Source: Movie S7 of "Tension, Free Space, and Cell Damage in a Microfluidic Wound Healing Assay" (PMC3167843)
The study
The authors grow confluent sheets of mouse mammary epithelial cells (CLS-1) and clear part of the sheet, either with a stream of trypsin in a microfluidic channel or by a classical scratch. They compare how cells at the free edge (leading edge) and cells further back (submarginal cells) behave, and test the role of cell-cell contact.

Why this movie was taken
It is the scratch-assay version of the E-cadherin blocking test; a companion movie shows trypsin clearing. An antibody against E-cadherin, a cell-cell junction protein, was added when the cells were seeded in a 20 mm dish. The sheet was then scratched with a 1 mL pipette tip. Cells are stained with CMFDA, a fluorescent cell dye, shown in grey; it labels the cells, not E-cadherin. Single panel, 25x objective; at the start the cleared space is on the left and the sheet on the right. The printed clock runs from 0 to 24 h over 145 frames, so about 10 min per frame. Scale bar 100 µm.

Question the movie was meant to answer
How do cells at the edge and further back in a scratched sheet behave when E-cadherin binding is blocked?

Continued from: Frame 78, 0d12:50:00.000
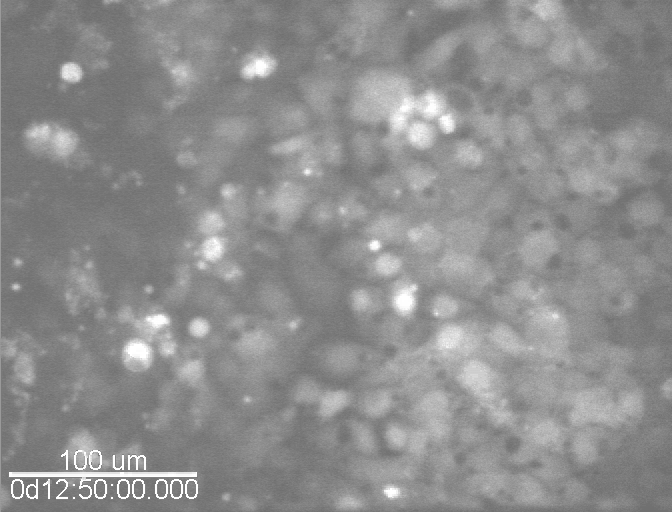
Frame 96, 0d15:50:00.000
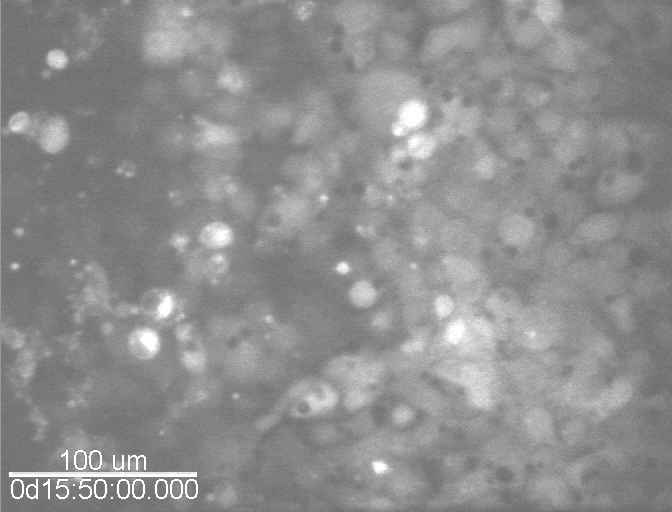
Net advance is now close to zero throughout the visible sheet, and cells rearrange in small groups. A dim area about 50–60 µm across opens to view behind the contact zone and persists, yet it stays clearly brighter than the empty dish was at the start. Thin, spread cells therefore probably cover it, and it need not be a hole. At its lower rim, a vacuole-bearing cell already has a tapered process pointing outward by 13:20–13:40, and keeps it while its body barely advances. A neighbour goes from lens-shaped to round, then lines up behind it, forming a strand. This fits protrusion with some remaining adhesion.

Along the rim, a rounded cell and a small bright body travel about 21 µm together in three hours. The brightest submarginal cell instead shifts slightly backward and loses its distinct body between 14:20 and 15:20, by flattening or overlapping its neighbour.

The rounded cells nearer the contact zone gain little ground. A sphere beside them vanishes and a similar one appears over 50 µm back by 13:20, perhaps the same loose cell. Individual cells still change partners, but wholesale scattering is not visible.

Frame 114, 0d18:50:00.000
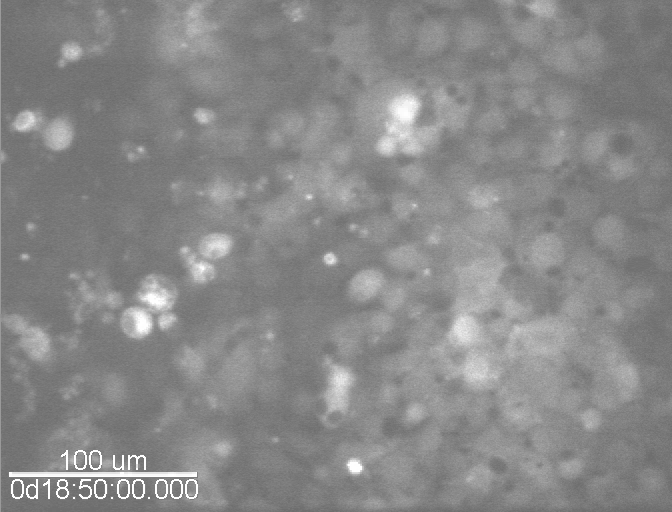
Cells in the closed region are pulling in, rounding and re-pairing rather than advancing. The vacuole-bearing cell's outward process fades by 16:20 and is gone by 16:40; its body rounds and slips back about 10 µm over three hours, so the protrusion produced no lasting forward movement. A small body near its former tip could be a remnant or a separate cell.

A bright cell becomes distinct beside it by 16:40 and rounds up. A thin bridge links the two by 17:50, and the bright cell then moves about 20 µm toward its partner until they form one elongated mass. Contractile pulling through the bridge is plausible, so cells under the antibody can perhaps still attach, through residual E-cadherin or other adhesions; overlap is also possible.

Nearer the contact zone, a rounded cell's large inclusion gives way to a granular, multilobed interior by 18:20, suggesting fragmentation. Its neighbours crowd closer without clear outward progress. Softer focus late on prevents judging whether the dim area has widened.

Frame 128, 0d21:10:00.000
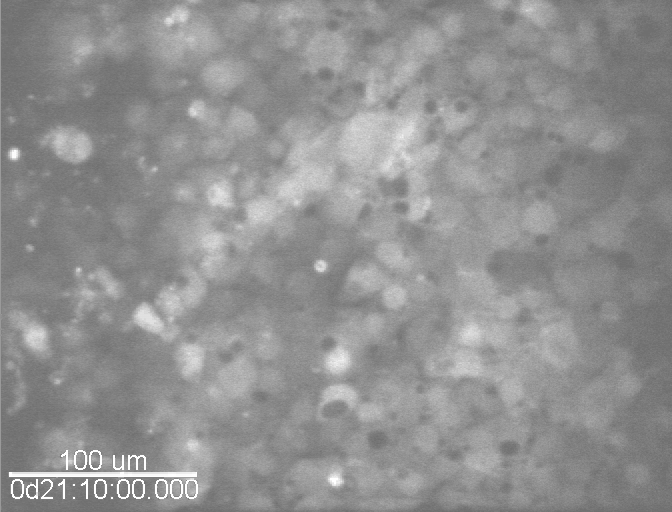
The closed sheet stays in place while its cells keep breaking and remaking contacts. The elongated mass separates by 19:10 into a bright lobed cell and its dimmer partner, so the pairing was brief contact or overlap, not a lasting bond. The bright cell rounds up, while the partner ends as a crescent of cytoplasm around a large vacuole. That could be fluid swelling or an engulfed body.

Near the contact zone, the sphere with the large inclusion gives way between 19:40 and 20:20 to several smaller rounded bodies, and its granular neighbour shrinks. This supports fragmentation and probably death, whether from poor attachment or injury.

Meanwhile a broad, dim band of cells gradually extends along the upper rim of the central dim area, and the rounded cluster behind it flattens or leaves the focal plane. A focal shift at 21:10 reveals more low, vacuolated cells across the dim area, so lack of dye signal had overstated the emptiness. Deeper in, however, a dark area about 20–35 µm wide appears by 20:00 and persists, possibly a real gap. Loosening remains local.

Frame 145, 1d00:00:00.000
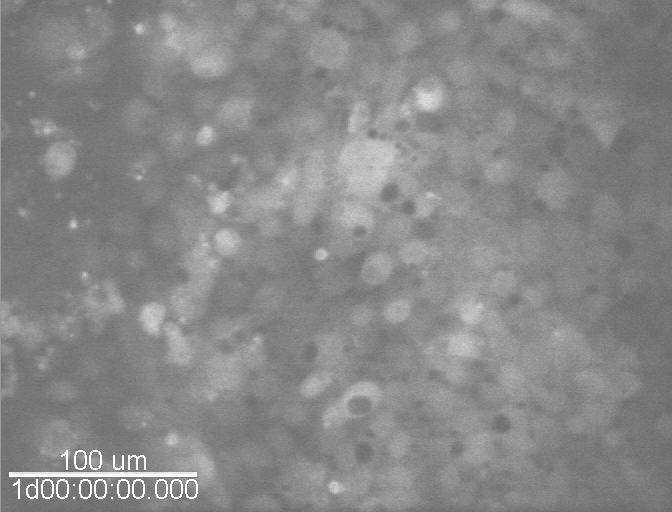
At 24 hours the closed sheet is still at rest, with average movement near zero, while individual cells round, slide past each other and change contacts. The bright rounded cell slides about 16 µm outward around its crescent-shaped partner and lies beside it by 22:40. It elongates by 23:30, and by 23:40 it is replaced by two bodies: a dim oval one where it lay and a brighter one against the partner. Two overlapping cells separating, fragmentation or division could each do this; the cell had been round for hours, which makes an ordinary mitosis less likely. The vacuolated partner shifts back about 11 µm, mostly after 23:00, and ends with cytoplasm ringing its vacuole, the lower body lying against it like a short tail. It is still motile, so its vacuole does not by itself signal death.

The oblique band along the central dim area becomes patchy. Beside its broad cell, a bright rounded cell emerges by 22:40, and another sphere becomes distinct nearer the contact zone by 24:00, suggesting retraction. An outermost compact body turns granular, consistent with fragmentation.

The deeper dark area is lost after 23:00, so it was not a lasting tear, although focus may contribute. The sheet ends locally rearranged without wholesale scattering; the antibody's role remains unproven here.

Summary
The sheet couples crawling on the dish to adhesion between neighbours, so opening space releases edge cells first and those behind later. At 0:00 the cells were packed behind a nearly straight cut. Within 20 minutes the margin moved 10–15 µm, probably by spreading plus relaxation of the crowded sheet. By 3:10 a patchy tongue of dim, low cells had advanced about 75 µm, while deeper cells stayed packed. Movement reached the following rows from about 4:00, and the deeper rows were fastest, about 4–8 µm/h, between 6:00 and 11:00.

From about 4:00 dim cells, probably the opposite margin of the scratch, also entered from the far side and moved inward. The two sides met first at 5:20–5:50 and had filled the visible gap by about 7:00. Movement then died away from the contact zone backward: cells next to it slowed by 8:00–9:00 and the whole sheet was nearly at rest by about 12:30. From then to 24:00 cells mostly rounded, separated and re-paired in place, some fragmenting. Fading signal and shifting focus limit the late readings.

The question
This movie answers partly. With the antibody present, edge cells still advance first, submarginal cells follow after a delay, and the visible gap closes. Neighbours move at different speeds and in different directions, with contacts made and broken (5:00, 6:30–7:20, 10:20, 17:50–19:10), as expected for looser coupling. Most deep cells stay packed, and wholesale scattering is not visible. The study's other movies give a rough comparison. Over hours 1–4, cells within 50 µm of the edge share a direction less here (order 0.51–0.59, where 1 is perfect) than in its scratch without antibody (Movie S5, 0.65–0.80), but more than in the antibody plus trypsin movie (S6, 0.19–0.45). This fits a partial loss of coordination. It is one movie of each, and their densities differ, with the sheet here crowded and the scratch without antibody visibly less so. Without replicates, matched density or a measure of blocking, the behaviour cannot be assigned to the antibody.

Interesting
Stall after contact: slowing spread back from where the two sides met. Contact inhibition [PMC4761371] or crowding could cause it. I am confident of the timing and fairly sure that the incoming cells are the opposite margin. A wider field, and a scratch too wide to close, would test this.

Rear release: one cell lost its long tail and jumped about 19 µm in ten minutes (6:30–6:40), then moved as far again, stalled and rounded. Stored contractile tension is likely (moderate confidence); the anchor is unknown. Imaging labelled focal adhesions and residual cadherin, with laser cutting of tails or myosin inhibition, would test this.

Unspread passengers: bright spheres travelled for hours without flattening, and some lobed bodies later smoothed while others fragmented. They could be injured, dying or extruded cells carried by neighbours. I am fairly sure of the passive transport but unsure of their fate. Z-stacks with annexin V and a membrane-impermeant dye would help.

Large vacuoles: dye-free compartments persisted in moving cells, and one ended ringed by cytoplasm at 24:00. Similar dark inclusions appear in the scratch without antibody, so blocking is not needed for them. Fluid uptake, swelling or engulfed unstained material could explain them; confidence is low. Fluid-phase dextran and lysosomal and membrane markers would separate these.

